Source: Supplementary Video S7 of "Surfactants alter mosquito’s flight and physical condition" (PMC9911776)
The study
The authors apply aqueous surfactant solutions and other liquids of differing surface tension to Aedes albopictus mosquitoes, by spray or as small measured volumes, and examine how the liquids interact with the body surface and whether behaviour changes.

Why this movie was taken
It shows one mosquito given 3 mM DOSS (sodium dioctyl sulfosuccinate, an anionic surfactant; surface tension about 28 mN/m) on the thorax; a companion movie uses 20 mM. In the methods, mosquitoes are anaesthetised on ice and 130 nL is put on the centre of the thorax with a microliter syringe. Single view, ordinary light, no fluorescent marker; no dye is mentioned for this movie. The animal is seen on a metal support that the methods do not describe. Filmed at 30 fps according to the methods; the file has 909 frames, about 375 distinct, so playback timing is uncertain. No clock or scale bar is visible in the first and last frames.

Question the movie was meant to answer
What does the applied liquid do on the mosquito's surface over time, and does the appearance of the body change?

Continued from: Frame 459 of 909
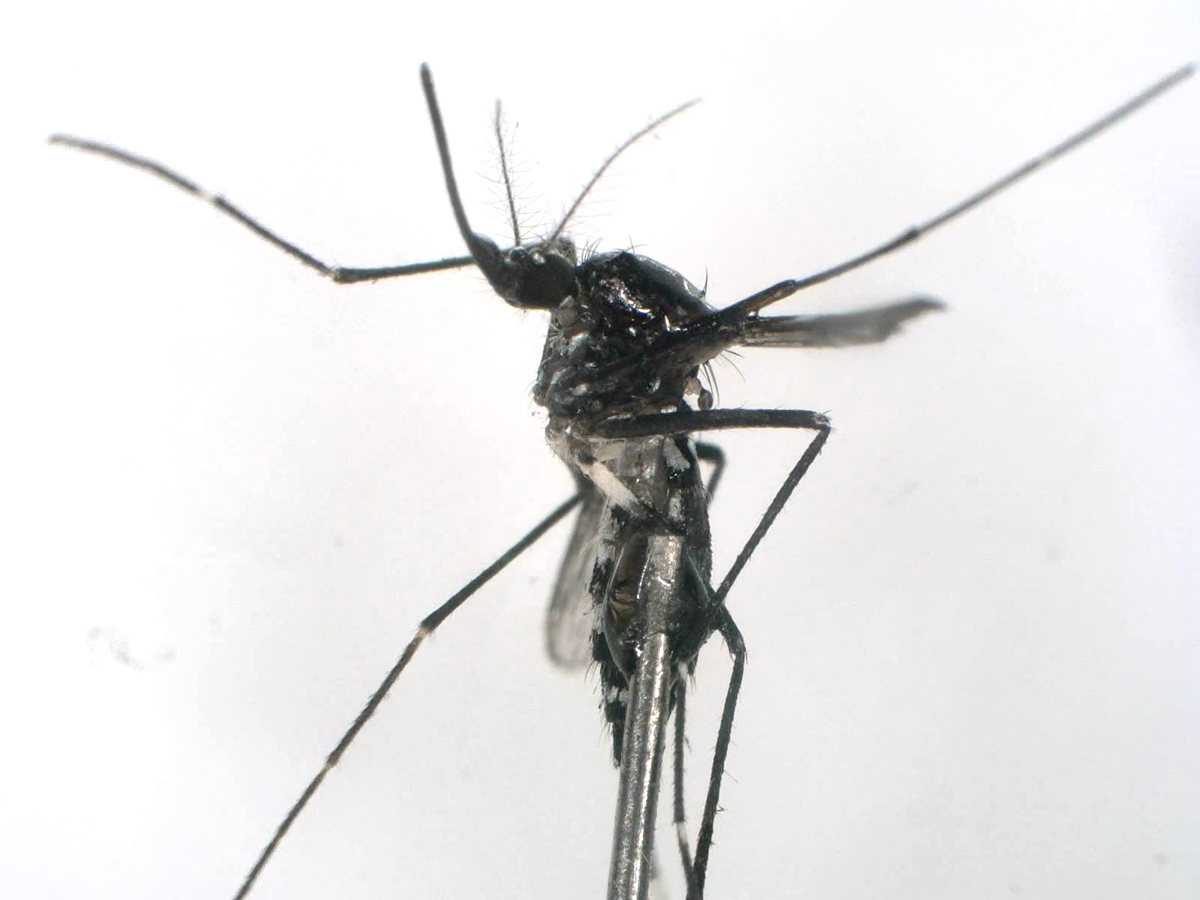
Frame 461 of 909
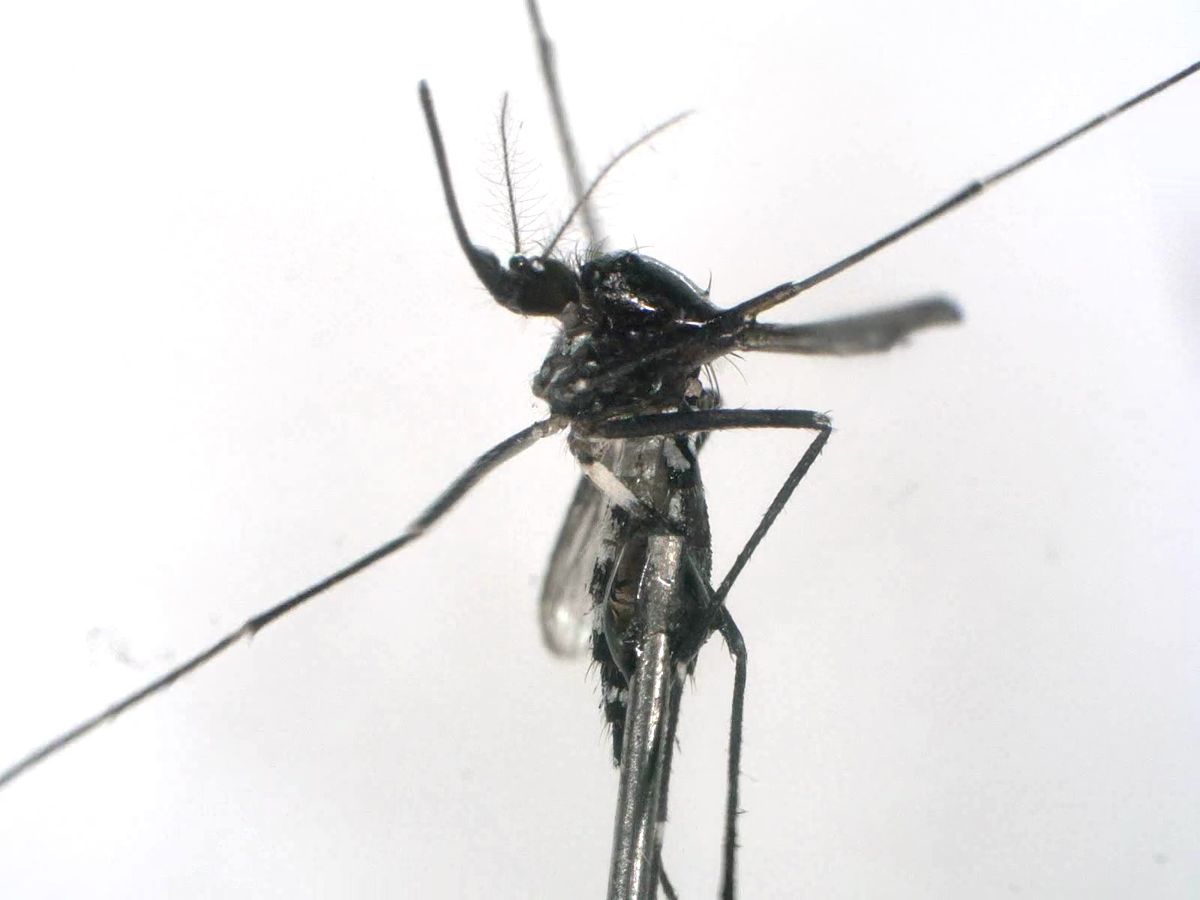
The mosquito now makes a large, abrupt change of leg posture, confirming the new bout of activity suspected in the last note. The foreleg that reached forward past the head now points up behind it. A second leg, probably the one that extended down beside the abdomen, now reaches forward from the underside of the thorax, and the free part of a leg beside the mount straightens downward. Such broad repositioning of several legs suggests that motor neurons and leg muscles still work together, favouring a pause over progressive paralysis. The change takes at most two frames, but uncertain timing, or even a cut, means its speed cannot be trusted.

The thorax tips only slightly, and its glossy liquid cap keeps its outline. The raised leg and lifted wing stay together at the wing root while other legs move. Capillary holding would do this, but the same leg rested there before any liquid, so muscle tone is as good a candidate. White scale patches on the abdomen and leg base remain bright, showing no further visible wetting.

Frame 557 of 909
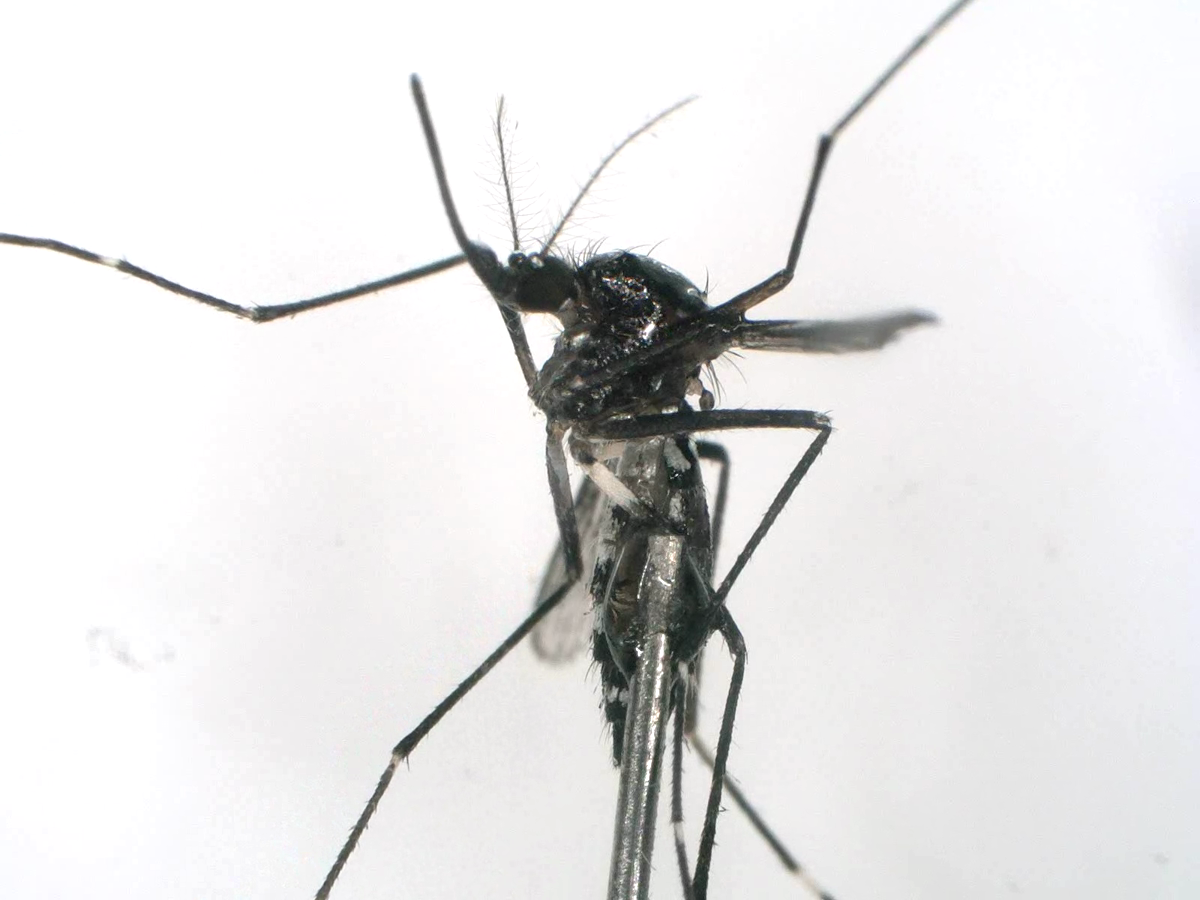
The mosquito ends its bout of movement and settles into a new, nearly fixed posture. Most of the change comes early: the foreleg behind the head swings forward and bends sharply at the knee, a banded leg comes into view behind the abdomen, and the leg reaching forward from the underside folds down. The nearer wing also rises briefly, showing more of its blade, and drops back, so its hinge still moves without sustained beating. The underside leg then creeps closer to the abdomen while the others barely move. A quick rearrangement followed by slow drift again fits a bout and a pause. Posture muscles may be holding the limbs, but a held pose cannot exclude gradual weakening.

The raised leg is informative: its femur stays along the wet thorax to the wing root while the segments beyond it flex and straighten at the knee, then settle pointing upward. The leg is therefore not paralysed, and its inner part may be held by liquid or braced by muscle, as it was when dry.

Highlights on the back look more broken, with bristles standing out, perhaps because the film is thinning by drainage, evaporation or uptake into the coat; slight tilt could also explain this. The thoracic side stays dark, and leg-base and abdominal patches stay white.

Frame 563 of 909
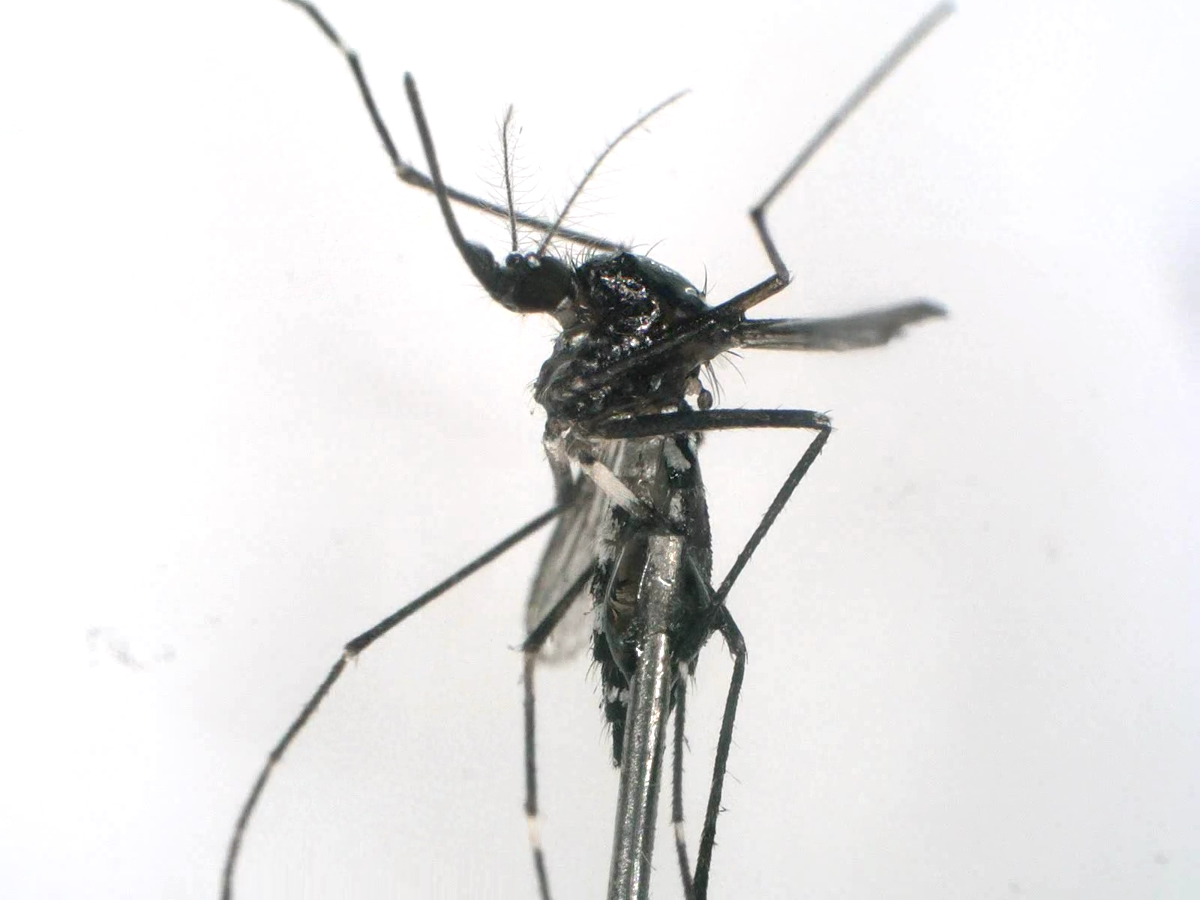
The mosquito starts another bout of leg movement, so the still posture of the last note was again a pause. The foreleg beyond the head moves first: its femur swings back out of view behind the thorax, and the outer leg then rises step by step. The banded leg behind the abdomen crosses to the belly side, while the leg from the underside lifts more gradually and curves at its tip. These legs move in different directions at different rates, which is hard to explain by sagging or a shift of the whole body. Motor neurons are probably still driving separate leg muscles, arguing against knockdown, though mild weakness cannot be excluded.

The raised leg swings its outer segments headward and bends them more sharply, yet its femur stays along the wet thorax. Liquid could be holding the inner part, but muscle bracing fits equally well, since the leg took this pose when dry. The wing stays lifted without beating. The glossy back barely changes, the thoracic side remains dark, and the leg-base and abdominal patches stay white, so no further wetting is visible.

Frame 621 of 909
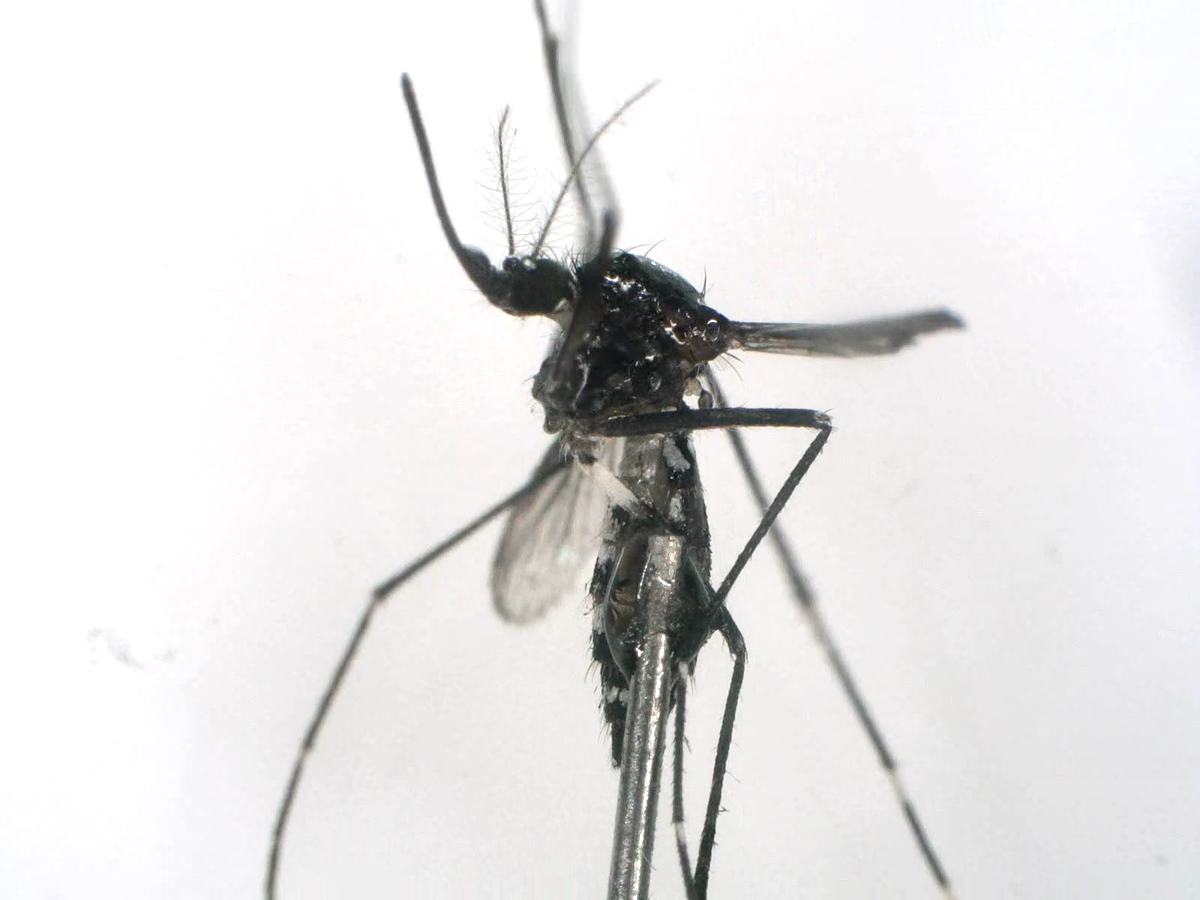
The mosquito swings its raised leg away from the wet wing root, so any liquid hold there was reversible and weaker than the leg muscles; the leg may equally have been braced there and never stuck. First the far foreleg lowers and reappears ahead of the thorax, and the banded leg moves from the belly side to behind the abdomen. A near-still pause follows. Then a new bout begins: the far foreleg swings up behind the head, and the raised leg abruptly swings headward, its femur now crossing the front of the thorax, while an outer leg segment blurs. The banded leg extends, the underside leg lifts, and the far wing shifts outward. Strong movement of several legs again argues against knockdown.

The nearer wing stays lifted and narrow without the leg, so liquid joining the two is not needed to hold it up. Hinge posture or wet folding of the membrane remains possible.

The uncovered thoracic side is dark and glossy down to near the leg bases, with ring-like highlights at the wing root. The liquid had therefore spread beneath the leg as well as around it, though spiracle entry is still not visible. Leg-base and abdominal patches remain white.

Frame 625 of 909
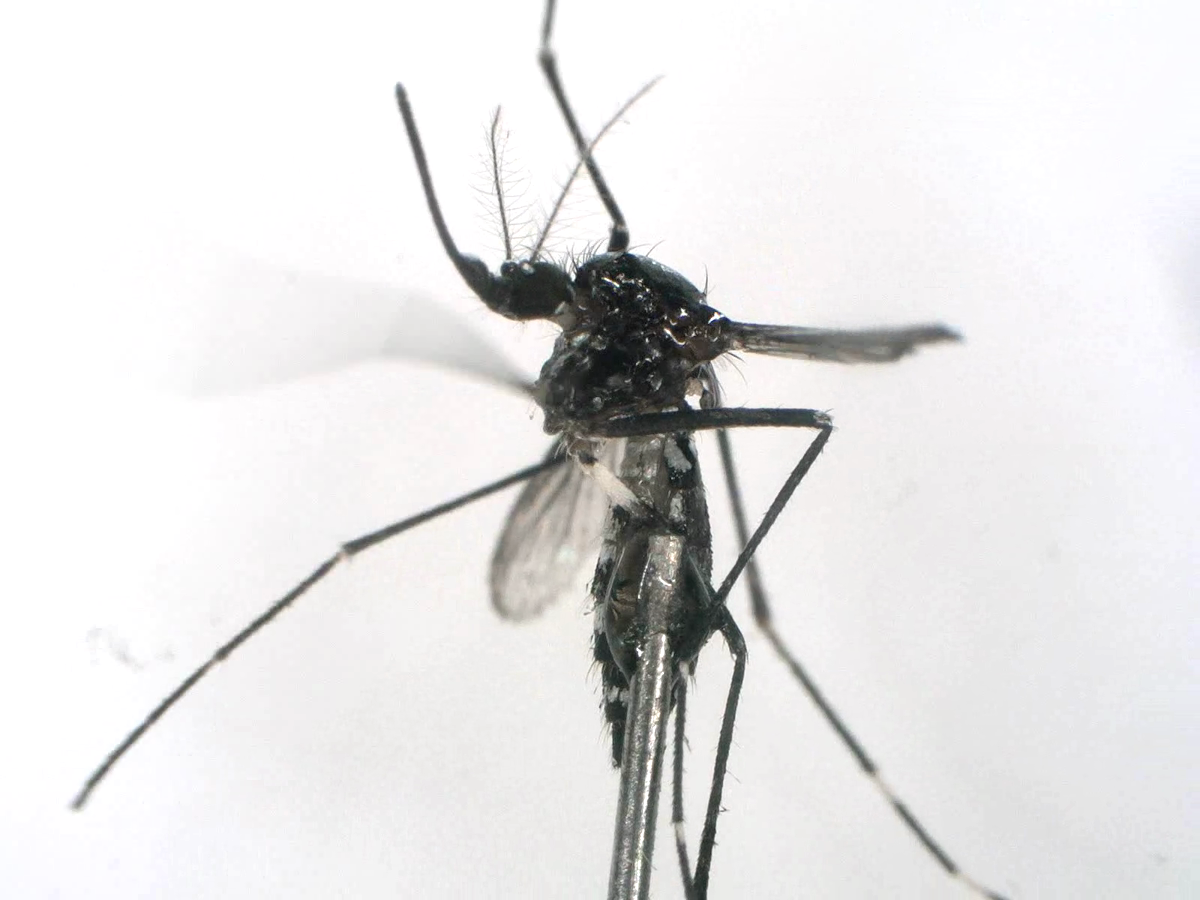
The mosquito's struggling bout intensifies, and the leg freed from the wing root now swings clear of the wet thorax. It blurs out ahead of the body on the underside, then sweeps toward the head, while the underside leg lifts forward and the banded leg extends outward. Motor neurons are probably driving strong muscle contraction in several legs, so DOSS has not caused visible knockdown, although subtle weakness remains possible.

The nearer wing also flicks briefly upward, blurring toward its tip, and then returns. No needle touches the thorax, so hinge or flight muscles are a likely cause, though recoil from the legs could contribute. One excursion is not sustained beating, and the membrane still looks narrow and ragged, probably folded or wet.

The fully uncovered thoracic side is dark, with only grey flecks where bright patches stood, consistent with liquid replacing air there. Highlights at the wing root change from rings to irregular crescents, so the film probably remains fluid and deforms with the hinge. Leg-base and abdominal scales stay white.

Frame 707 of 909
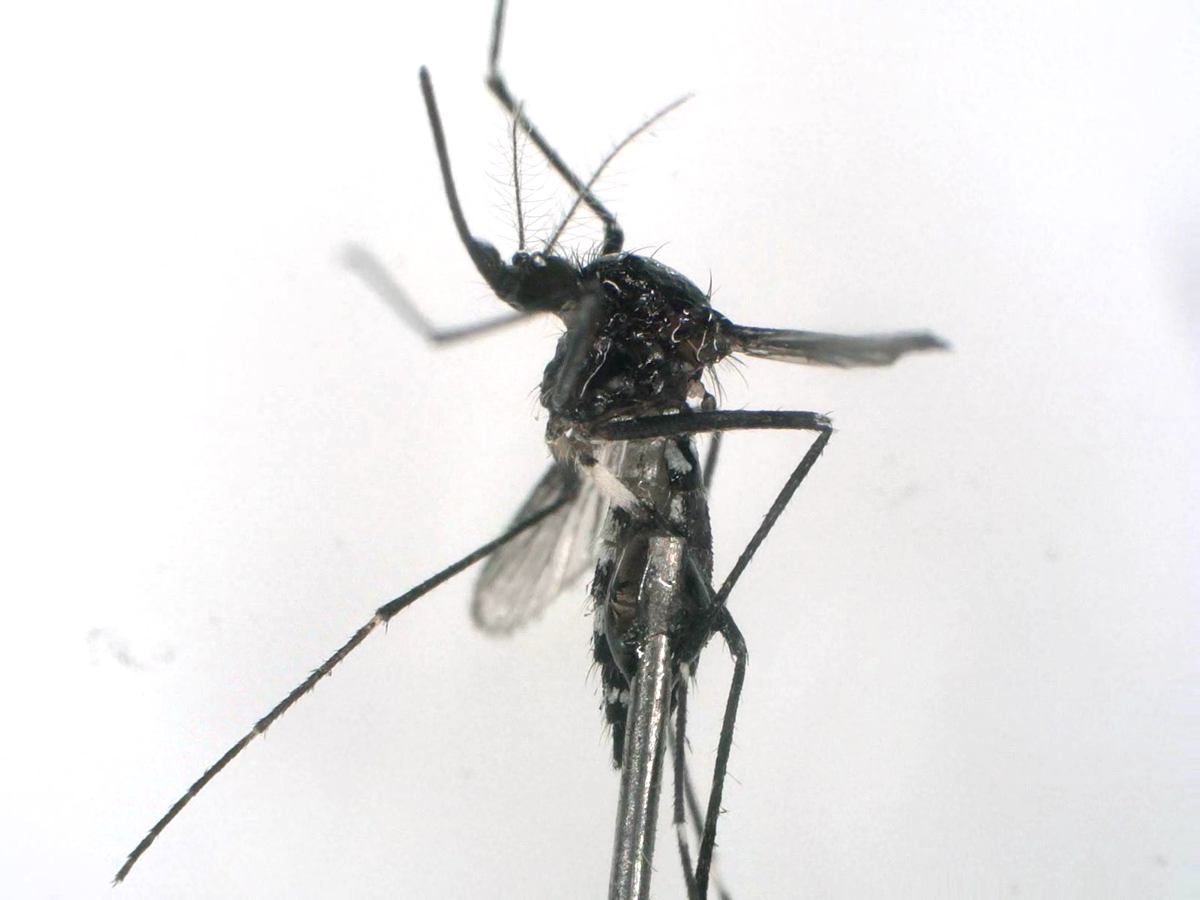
The mosquito ends the bout and returns to slow postural drift, the same burst-and-pause pattern as before. The freed leg quickly swings back, its femur again crossing the front of the thorax and its knee bending beside the head, while the banded leg folds back behind the abdomen. The underside leg then sinks gradually, and the freed leg's outer part creeps away from the proboscis. Slow motor neurons could produce this, but sagging as muscle tone falls would look similar. The freed leg stays blurred even when nearly still because it lies out of focus, so its blur alone does not show speed.

The nearer wing holds its lifted, narrow shape without another flick. Highlights on the side of the thorax become finer and more thread-like, outlining surface relief. The film is probably thinning into menisci around scales and grooves, by drainage or evaporation, though changed lighting angle could contribute. The wetted side stays dark and the leg-base and abdominal scales stay white, so wetting has neither reversed nor visibly advanced.

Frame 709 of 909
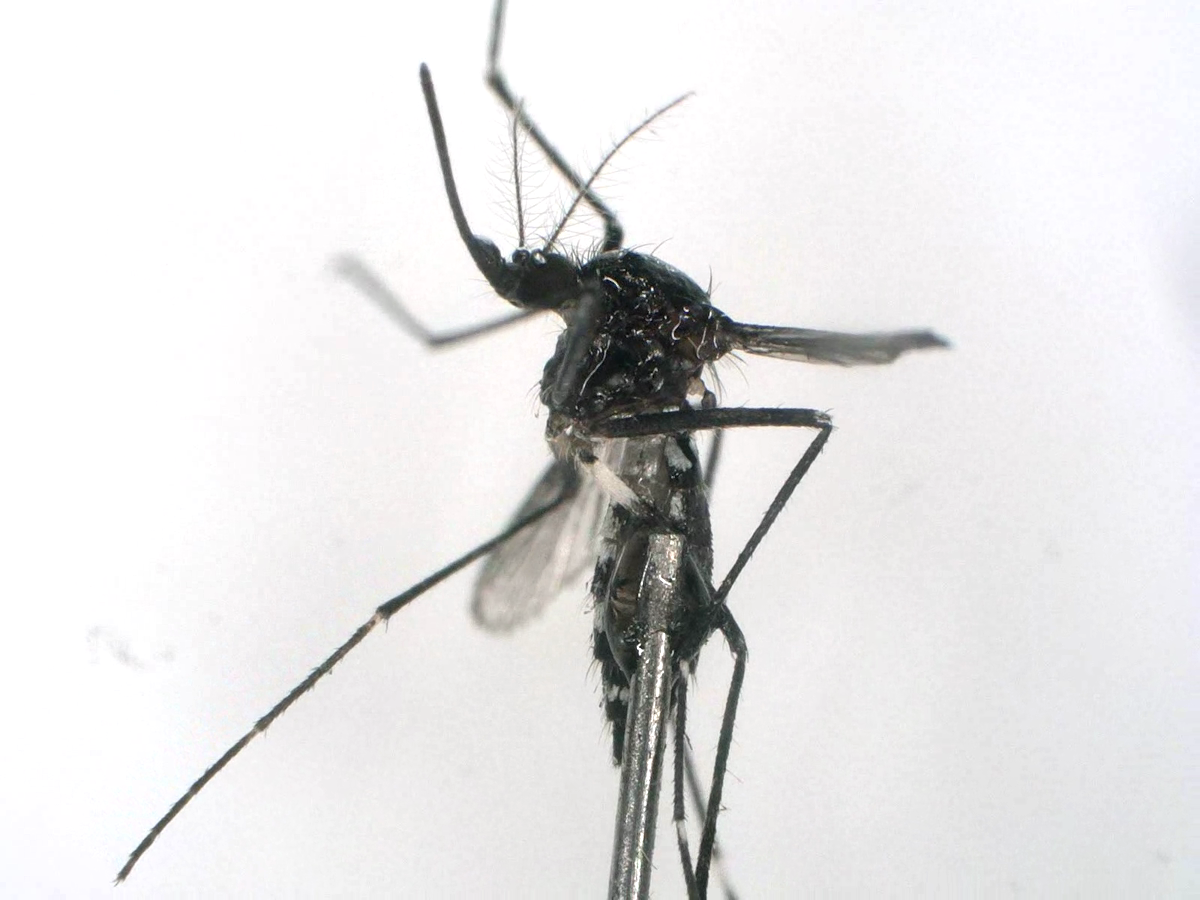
The mosquito stays in the pause described in the last note. The only leg change is a very small one: the freed leg's outer part moves slightly farther from the proboscis while the head and thorax lift by a hair, and the other legs hold their angles. This continues the earlier slow drift, and either low-level activity of posture muscles or slight sagging could produce it. Over so short an interval, it says nothing new about recovery or impairment.

The wetted coat does not visibly change either. The thread-like highlights on the thoracic side and wing root keep nearly the same pattern, so the remaining liquid is not visibly flowing, although thinning could be too slow to see here. The nearer wing stays lifted and narrow, the haltere still projects free behind its base, and the leg-base and abdominal scales remain white, showing no further spread of wetting.

